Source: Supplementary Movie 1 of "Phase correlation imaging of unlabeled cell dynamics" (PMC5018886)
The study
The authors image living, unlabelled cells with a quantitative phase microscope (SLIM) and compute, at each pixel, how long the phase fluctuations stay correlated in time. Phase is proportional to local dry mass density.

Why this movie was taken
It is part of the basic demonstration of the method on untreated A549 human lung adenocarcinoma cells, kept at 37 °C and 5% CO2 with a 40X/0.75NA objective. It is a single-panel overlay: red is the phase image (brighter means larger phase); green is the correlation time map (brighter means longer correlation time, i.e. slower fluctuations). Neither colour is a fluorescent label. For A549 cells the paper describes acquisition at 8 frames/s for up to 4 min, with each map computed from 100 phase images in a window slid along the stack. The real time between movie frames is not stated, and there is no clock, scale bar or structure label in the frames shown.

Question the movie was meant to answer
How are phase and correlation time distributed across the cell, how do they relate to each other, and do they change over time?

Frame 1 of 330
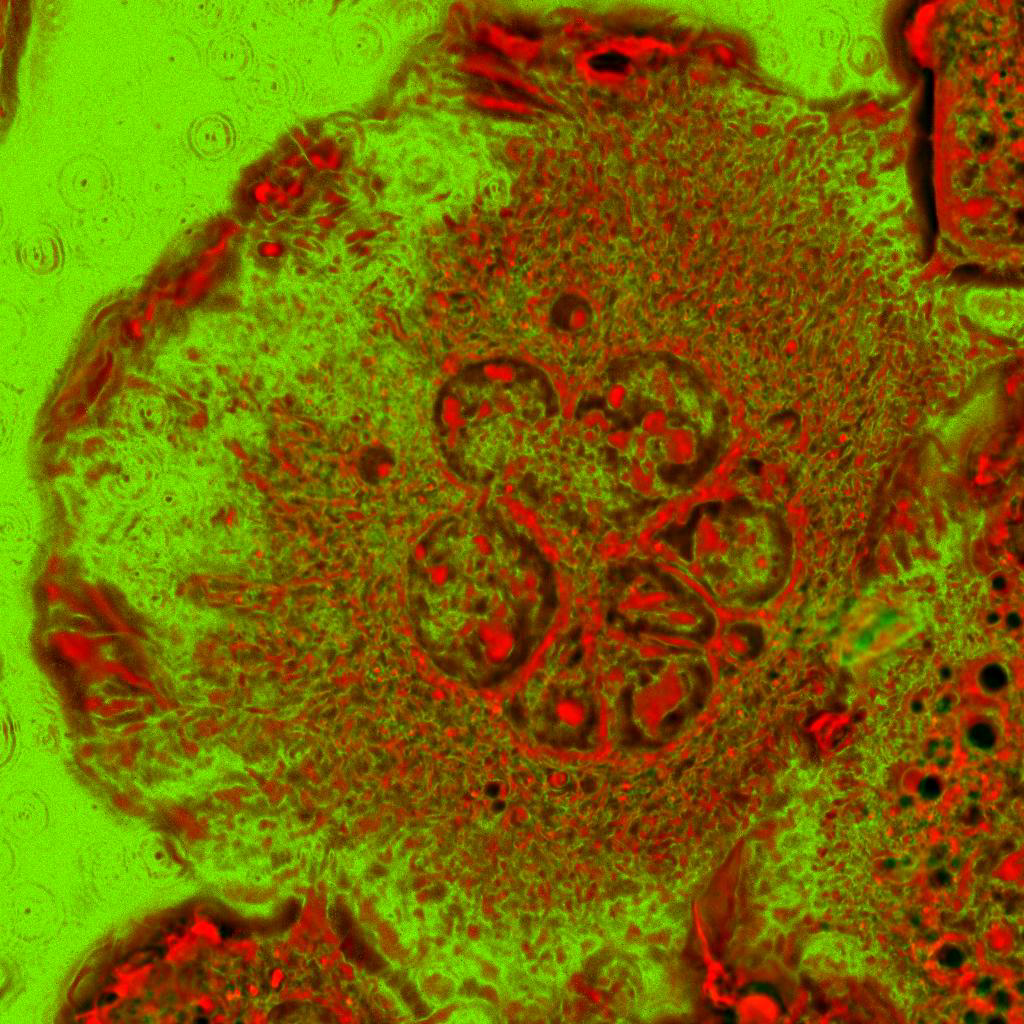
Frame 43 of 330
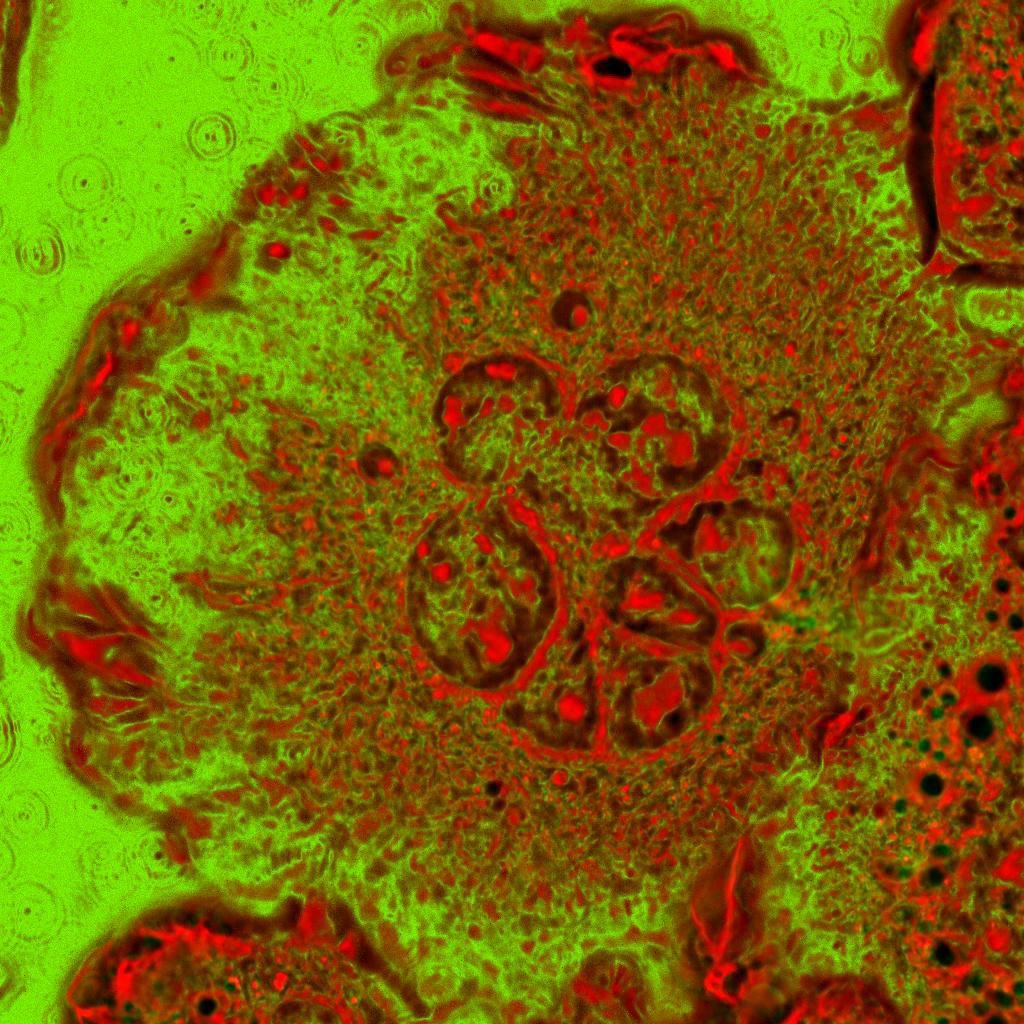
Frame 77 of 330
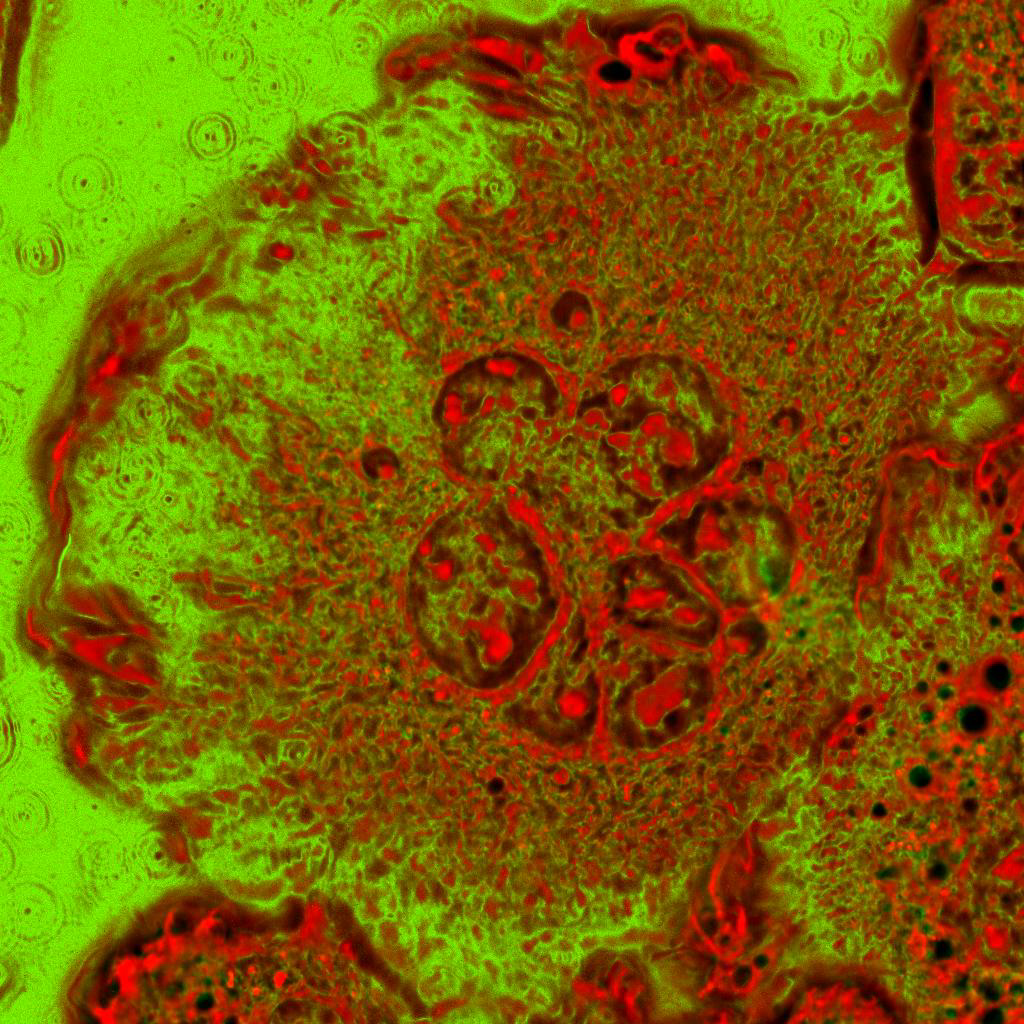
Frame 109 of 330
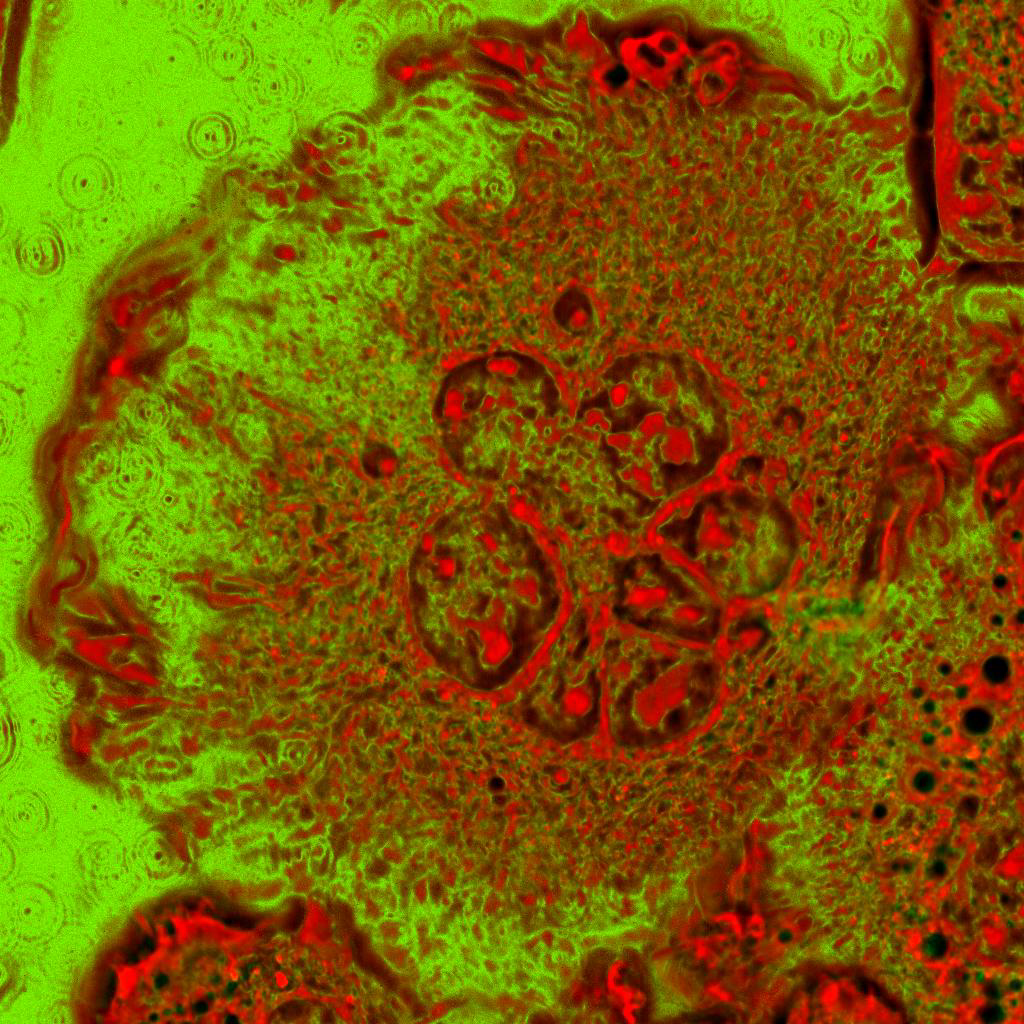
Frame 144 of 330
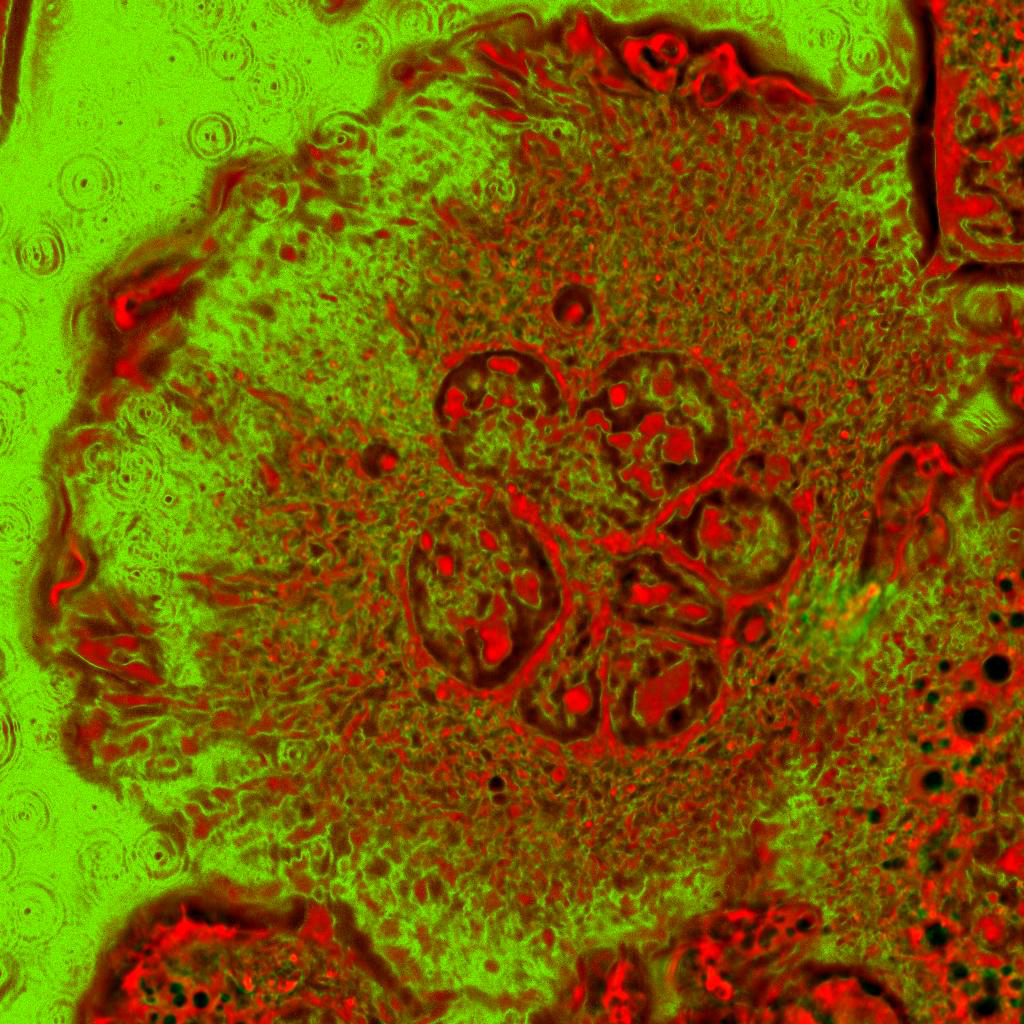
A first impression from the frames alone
Moving objects break the rule that high local contrast goes with short correlation time. Seen: almost all high-contrast structures (nucleoli, folds, resting vacuoles) score short correlation times. The exceptions seem to be things that move or have just appeared. The blurred body keeps dense and low-phase streaks that both score fairly long; scattered dense specks in the organelle zone also score long, more visibly after about frame 226; the newly sharpened rim at 330 is less short than older folds. Inference: phase may be shown at one instant while correlation time is averaged over a 100-image window, so a mover would carry the value of the place it has just entered. Mismatch between the two signals might then flag mobile objects without tracking. The alternative is real slow internal fluctuation in these bodies, or defocus for the blurred one.

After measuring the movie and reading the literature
Mislabelled colour and averaging explain odd moving objects
In both of the paper's movies the green colour appears to show how fast the signal fluctuates, not how slow as the caption says, so the one streaked body that looked strangely slow is simply changing fast, within an average taken over frames before and after the one shown.

The decisive test, recomputing maps from raw phase, could not be run; everything below rests on the displayed channels of two cells.

The first reader noticed that in an untreated A549 cell most dense structures are dark green, while a blurred streaked body and some specks keep strong phase contrast and bright green. Reading green as correlation time, dense things looked fast and some moving things slow.

The pattern is partly there. The body is brighter green than other dense pixels at 4 of 4 times, strongly at three (95-112 vs about 30). But most movers are not exceptions: 1,696 of 5,002 moving specks are bright green, against 553 of 3,208 stationary ones.

The biological sign is reversed. Supplementary Fig. S2 shows this cell in two overlays, and the movie matches the one labelled bandwidth, where bright means fast. Figs S1 and 3 show the same for Movie 2's cell, so this holds for 2 of 2 movies by eye. Recomputation in Movie 1 agrees: green rises with bandwidth and falls with frame-to-frame persistence at 4 of 4 times. The body flickers most strongly in the searched cell area and visibly reshapes within a few frames, so a fast score is expected. What it is remains unknown.

The reader's second idea, instant phase against windowed correlation, is supported. One large glitch at 206 produces green steps at 157 and 257, exactly 100 frames apart; seven smaller glitches give no such pair, and 257 has a smaller red change of its own. The map therefore looks ahead: one late ridge darkens green some 30 frames before it appears, though other flap movement may contribute.

The stronger claim, that mismatch measures speed, fails. Displacement hardly predicts green once window contrast or dwell is held (0.06-0.08), while dwell does (-0.50). Bright green occurs in 2,510 of 6,111 short-dwelling specks and 50 of 2,026 long-dwelling ones.

A further inference concerns why dense things score slow. Static mean phase predicts green even when fluctuation size and persistence are held, in the cell and in empty background, at 4 of 4 times. This suggests that the temporal mean was kept, although the supplement describes subtracting it. Against this, mean-removed dynamics also contribute (partial -0.43 to -0.47), and the published calculation could not be reproduced. Dense structures may therefore also be truly slower.

Overall this is a caption naming the wrong map plus window averaging. The source figures label the maps correctly but do not discuss moving exceptions. The nearest opened methods papers already handle static terms and drift in other modalities. No physical speeds are given, since the frame interval is unresolved.

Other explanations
A. Mismatch marks speed (reader's view). For: displacement vs green rho 0.225. Against: 0.063 after instantaneous and window-mean contrast, 0.081 after dwell; dwell keeps -0.50 after displacement and contrast. It reads transient occupancy, weakly speed. Even sign persistence adds almost nothing, with the wrong sign, once window-mean contrast is held over all pixels (partial +0.01 to +0.15). About 8% as an independent speed readout.

B. Genuinely slow fluctuation inside the moving bodies. Against: reversed sign; uncentred autocorrelation of the body 0.76 at lag 1 and 0.32 at lag 5 vs 0.97 and 0.86 in a nucleolus. For: after mean removal the body's lag-1 (0.63-0.69) is only slightly below the nucleolus (0.74). About 2%.

C. Defocus of the body. For: blur, halo, apparent contrast reversal. Static defocus cannot give fast decorrelation. Contributor about 60%; sole cause 5%. No focus series exists to test it.

D. Codec leakage between colours. For: blue up to 61; green steps together with red at 206. Against: green otherwise changes smoothly (0.998 between frames) and the late ridge leaves no green line. About 3% as main cause.

E. Dense structures really slower, without a retained mean. For: mean-removed bandwidth still correlates at 0.54-0.59, and mean-removed lag-1 keeps a partial of -0.43 to -0.47. Against: |mean| effect at held dynamics, in cell and background; mean-removed decay similar in a nucleolus and cytoplasm, one ROI each. About 25% as the whole account; likely true in part. Raw phase would decide.

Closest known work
Nearest: PMC5018886 (opened; source). Same cell, both maps, same window length. Left as new: the caption/map mismatch in both movies, the centred window, and the inferred retained mean; none is a biological finding.
PMC12642996 (opened by passages; Guide to dynamic OCT data analysis): treats the zero-frequency term as the static signal and warns that mean frequency can pick up drifting material. Same concern; different modality, no instant-versus-window overlay.
PMC11196589 (opened by passages; iSCORS chromatin): divides by the temporal average and subtracts one, with a 1 s window chosen to exclude cell movement. Same concern; different optics and question.
PMC8699730 (search opening only, not opened): combines fluctuation maps and optical thickness.
No paper re-examining PCI maps was found; searches cover open titles and abstracts only.

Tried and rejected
Could not be run: the reader's own test (raw phase, other window lengths, phase shown at start, middle or end), because no raw stack is available; the red channel stood in.
Did not work: the paper's second-moment correlation time recomputed from red (rho near 0 for signed, absolute or squared autocorrelation), so bandwidth and lag-1 were used.
Simulation: static offset lowers bandwidth only if the mean is kept (1.82 to 0.20; unchanged when centred), but second-moment tau barely changed, so it does not reproduce the maps.
Against the dust control as first run: background SD also rose (3.1 to 3.9) and predicted green slightly better than |mean| (-0.404 vs -0.368); hence the SD-matched rerun, where SD still keeps its own partial (-0.37 to -0.44).
Window length: fits at 120-150 frames equal 100, so the length rests on the glitch.
Movie 2 window: a double glitch at 187-188 with green steps at 178 and 197 hints at about 20 movie frames, but contrast fits keep improving to 60; left open.
Short-window SD: weak and nearly flat with offset. Drift: 5.5 half-resolution px at most; the background registration jumps there are unreliable. A check failed on syntax, rerun as 27.

